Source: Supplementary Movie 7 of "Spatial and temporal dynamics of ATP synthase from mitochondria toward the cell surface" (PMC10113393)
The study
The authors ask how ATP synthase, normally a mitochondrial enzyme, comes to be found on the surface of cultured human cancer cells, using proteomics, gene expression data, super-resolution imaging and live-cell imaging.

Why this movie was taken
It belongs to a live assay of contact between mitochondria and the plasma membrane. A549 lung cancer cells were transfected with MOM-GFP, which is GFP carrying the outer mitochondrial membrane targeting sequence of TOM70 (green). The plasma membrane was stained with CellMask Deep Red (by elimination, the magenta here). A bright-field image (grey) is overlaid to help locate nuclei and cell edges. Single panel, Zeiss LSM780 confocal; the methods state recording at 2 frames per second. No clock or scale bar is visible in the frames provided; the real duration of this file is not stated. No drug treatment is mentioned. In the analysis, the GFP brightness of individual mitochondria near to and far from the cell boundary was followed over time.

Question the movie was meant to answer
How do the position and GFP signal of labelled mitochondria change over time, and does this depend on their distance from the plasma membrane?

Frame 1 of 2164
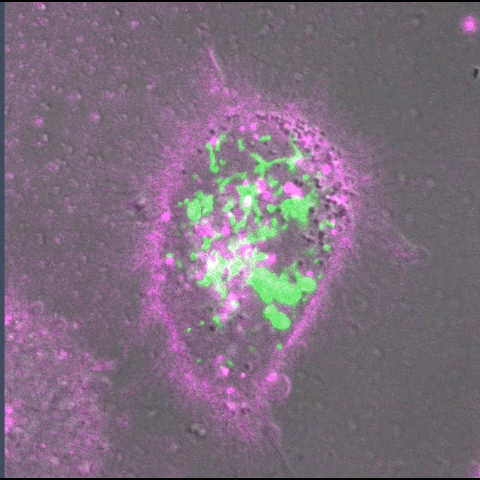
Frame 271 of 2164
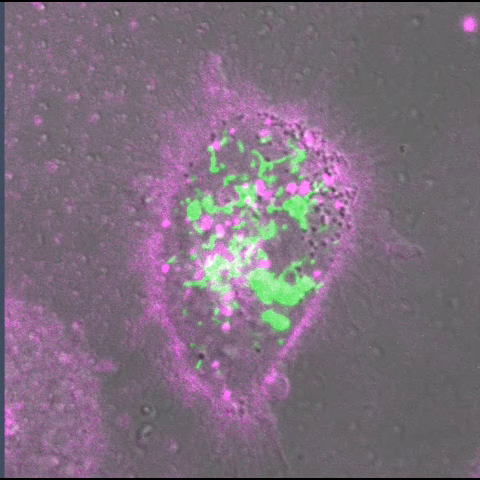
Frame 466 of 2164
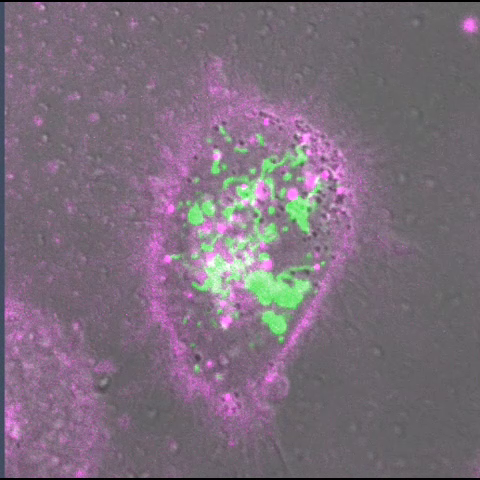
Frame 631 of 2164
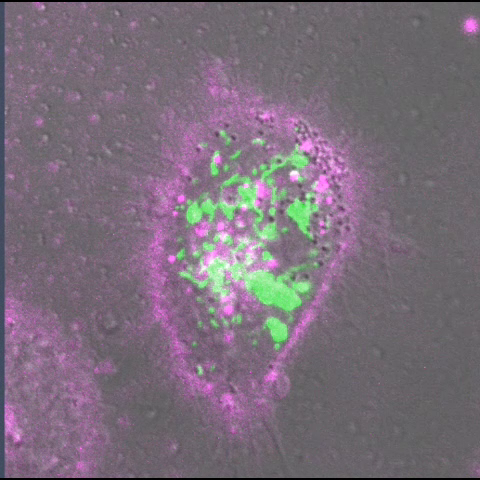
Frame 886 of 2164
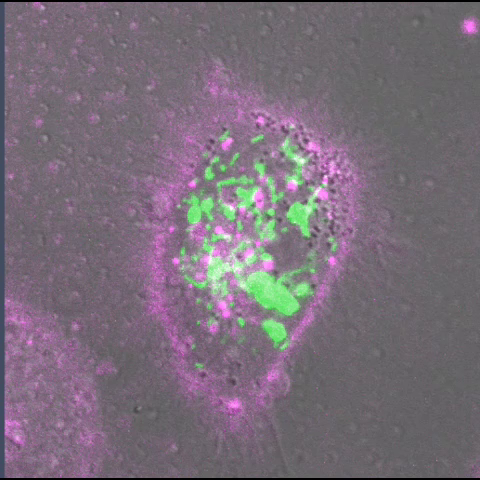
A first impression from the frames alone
MOM-GFP masses are filled solid, with no outer-membrane rim, suggesting stacked outer membrane rather than swollen mitochondria. Seen: the masses and the round lobe (about 1111-1235) show GFP across their whole area, with no bright shell or dark lumen, and they send out thin tubules. Inference: one swollen mitochondrion labelled only in its outer membrane should look hollow at this size, so the fill favours packed small mitochondria or multilayered outer membrane. Established: GFP on the cytosolic face of membranes can stack them through weak dimerisation, and mitochondrial-derived compartments are TOM70-enriched, multilamellar outer-membrane domains. The reporter may have created, or revealed, an outer-membrane storage domain. This matters because brightness of such bodies would not report ordinary mitochondria. Saturation or out-of-focus light could fill in a rim.

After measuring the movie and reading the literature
Solid green mitochondrial masses are clipped in display
The big green blobs in this one cancer cell do look evenly filled, but the green signal sits at a brightness ceiling inside them, so the movie cannot show whether they are stacked membrane, packed small mitochondria or swollen mitochondria.

What cannot be tested comes first: this movie has no unclipped signal, no z-stack, no second mitochondrial marker and no EM, so the contents of the bodies are unknown. Everything below concerns one cell, plus one other MOM-GFP movie and one figure panel.

In this A549 cell, MOM-GFP labels thin mitochondria and several large bodies. The first reader saw them as green throughout, with no bright edge, and proposed stacked outer membrane. The even look is there: the value is flat from just inside the edge to the centre, and an 87-frame average of the round lobe has no central dip. In 4 of 4 tracked masses the centre is on average slightly brighter than the zone near the edge.

But evenness says little. Core brightness lies at 228-238 in 143 of 145 mass-frames and hardly falls over the movie, while thin mitochondria dim (ridge median 224.5 to 209) and their brightest points pile up at the same value. Noise is lower there than at mid levels, though not as low as plain background. These are signs of a ceiling. The file is not at 255, so I infer clipping in the GFP layer before overlay; focus loss of thin mitochondria is a partial alternative.

Could a hollow body hide under the ceiling? A modelled 1.8 um shell would be only 3-29% as bright in the centre as at the rim, so it needs strong overdrive, and solid balls fitted the lobe somewhat better. With assumed pixel size and blur this leans weakly against one simple hollow mitochondrion. It does not separate stacked membrane from packed mitochondria.

My lead guess is packed small mitochondria (about 50%). By eye, the one saturated clump in the TIRF movie of the same reporter turns grainy as saturation fades, and one irregular mass in the main movie opens around a dark gap. Against this, counted maxima in the TIRF clump fell from 14 to 7 rather than rising, TIRF sees only the cell base, and the lobe is smooth and round. That the reporter causes the clumps is untested. Such uniform masses were absent in 2 of 2 Mito-GFP movies, but settings and cells differ.

The paper pictures such bodies in another cell (Fig. 3a) and a clump in Supplementary Fig. 5a, but the passages read do not discuss them. The nearest known result is the yeast multilamellar Tom70-GFP domain; dense clumps from an outer-membrane protein are also known. What remains is modest: in this movie, brightness cannot be measured inside these clipped bodies.

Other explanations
1. Stacked outer membrane (OSER-like or MDC-like), about 20%. FOR: reporter in a pEGFP-N1 vector; smooth outlines; bright fill; lobe edge fits a solid ball. AGAINST: its defining test, exclusion of an inner-membrane marker or EM layers, cannot be run here; mCherry-TOM20-N alone stays tubular.
2. Single swollen mitochondria with a clipped shell, about 15%. FOR: clipping can hide a rim. AGAINST: a modelled 1.8 um thin shell has a centre/rim ratio of 0.03-0.29, so about 3.5-fold or more overdrive is needed; blurred solid balls fitted the lobe somewhat better (rmse 2.6-3.0 against 3.7-4.1). Pixel size (0.10 um) and blur are assumed, so this is weak.
3. Reporter aggregate, or GFP in an autolysosome, about 10%. FOR: compact round shape. AGAINST: only partial overlap with CellMask vesicles was seen; not tested with a lysosome marker.
4. No clipping: truly uniform brightness. FOR: core pixels are below 255. AGAINST: shared value in 4 of 4 masses and in the brightest thin ridges, and no dimming while thin mitochondria dim.
Remaining about 5%: other or mixed contents.

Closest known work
Nearest: PMC13278180 (opened by passages): in yeast, Tom70-GFP-rich, Tim50-excluding multilamellar outer-membrane domains (MDCs), also induced by overexpressed outer-membrane proteins. Same: outer-membrane reporter enriched in round bodies. Differs: yeast and a two-marker definition. What is left as new would be such domains made by a TOM70-anchor GFP in human A549 cells, which this movie does not show.
PMC9568670 (opened by passages): mitofusin variants tether mitochondria into dense perinuclear clusters; the authors say fluorescence microscopy cannot tell whether the cluster is fragmented or reticular. Same: dense clumps with an outer-membrane protein. Differs: a genuine tether, with EM.
PMC2737311 (opened by passages): calnexin OSER; reports the Snapp 2003 claim that weak GFP dimerisation stacks ER and disputes it for calnexin. Differs: ER.
PMC9707766 (opened by passages): mCherry-TOM20-N alone stays tubular; speaks against clumping by any outer-membrane reporter.
PMC10113393 (source, opened by passages).

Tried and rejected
File-level clipping at 255: rejected, few core pixels reach 250. Rim read from green-minus-magenta: its slight rise at radius 4 px (102 against 98.6) follows the fall of magenta and grey, not green. First shell/ball fit with fixed 0.3 um blur gave shells rmse 9-11; freeing the blur gave 3.7 or more, so it is only weak evidence. The green-on-red slope in cores (mostly 0.1-0.5) was not used, because magenta noise dilutes it. Counting grains in the Movie 9 clump: went against the packed reading (14 maxima to 7). Eight literature searches on reporter clumping, the MOM-GFP construct and MDCs and two on GFP membrane stacking found no direct match in mitochondria; that is not proof of absence.

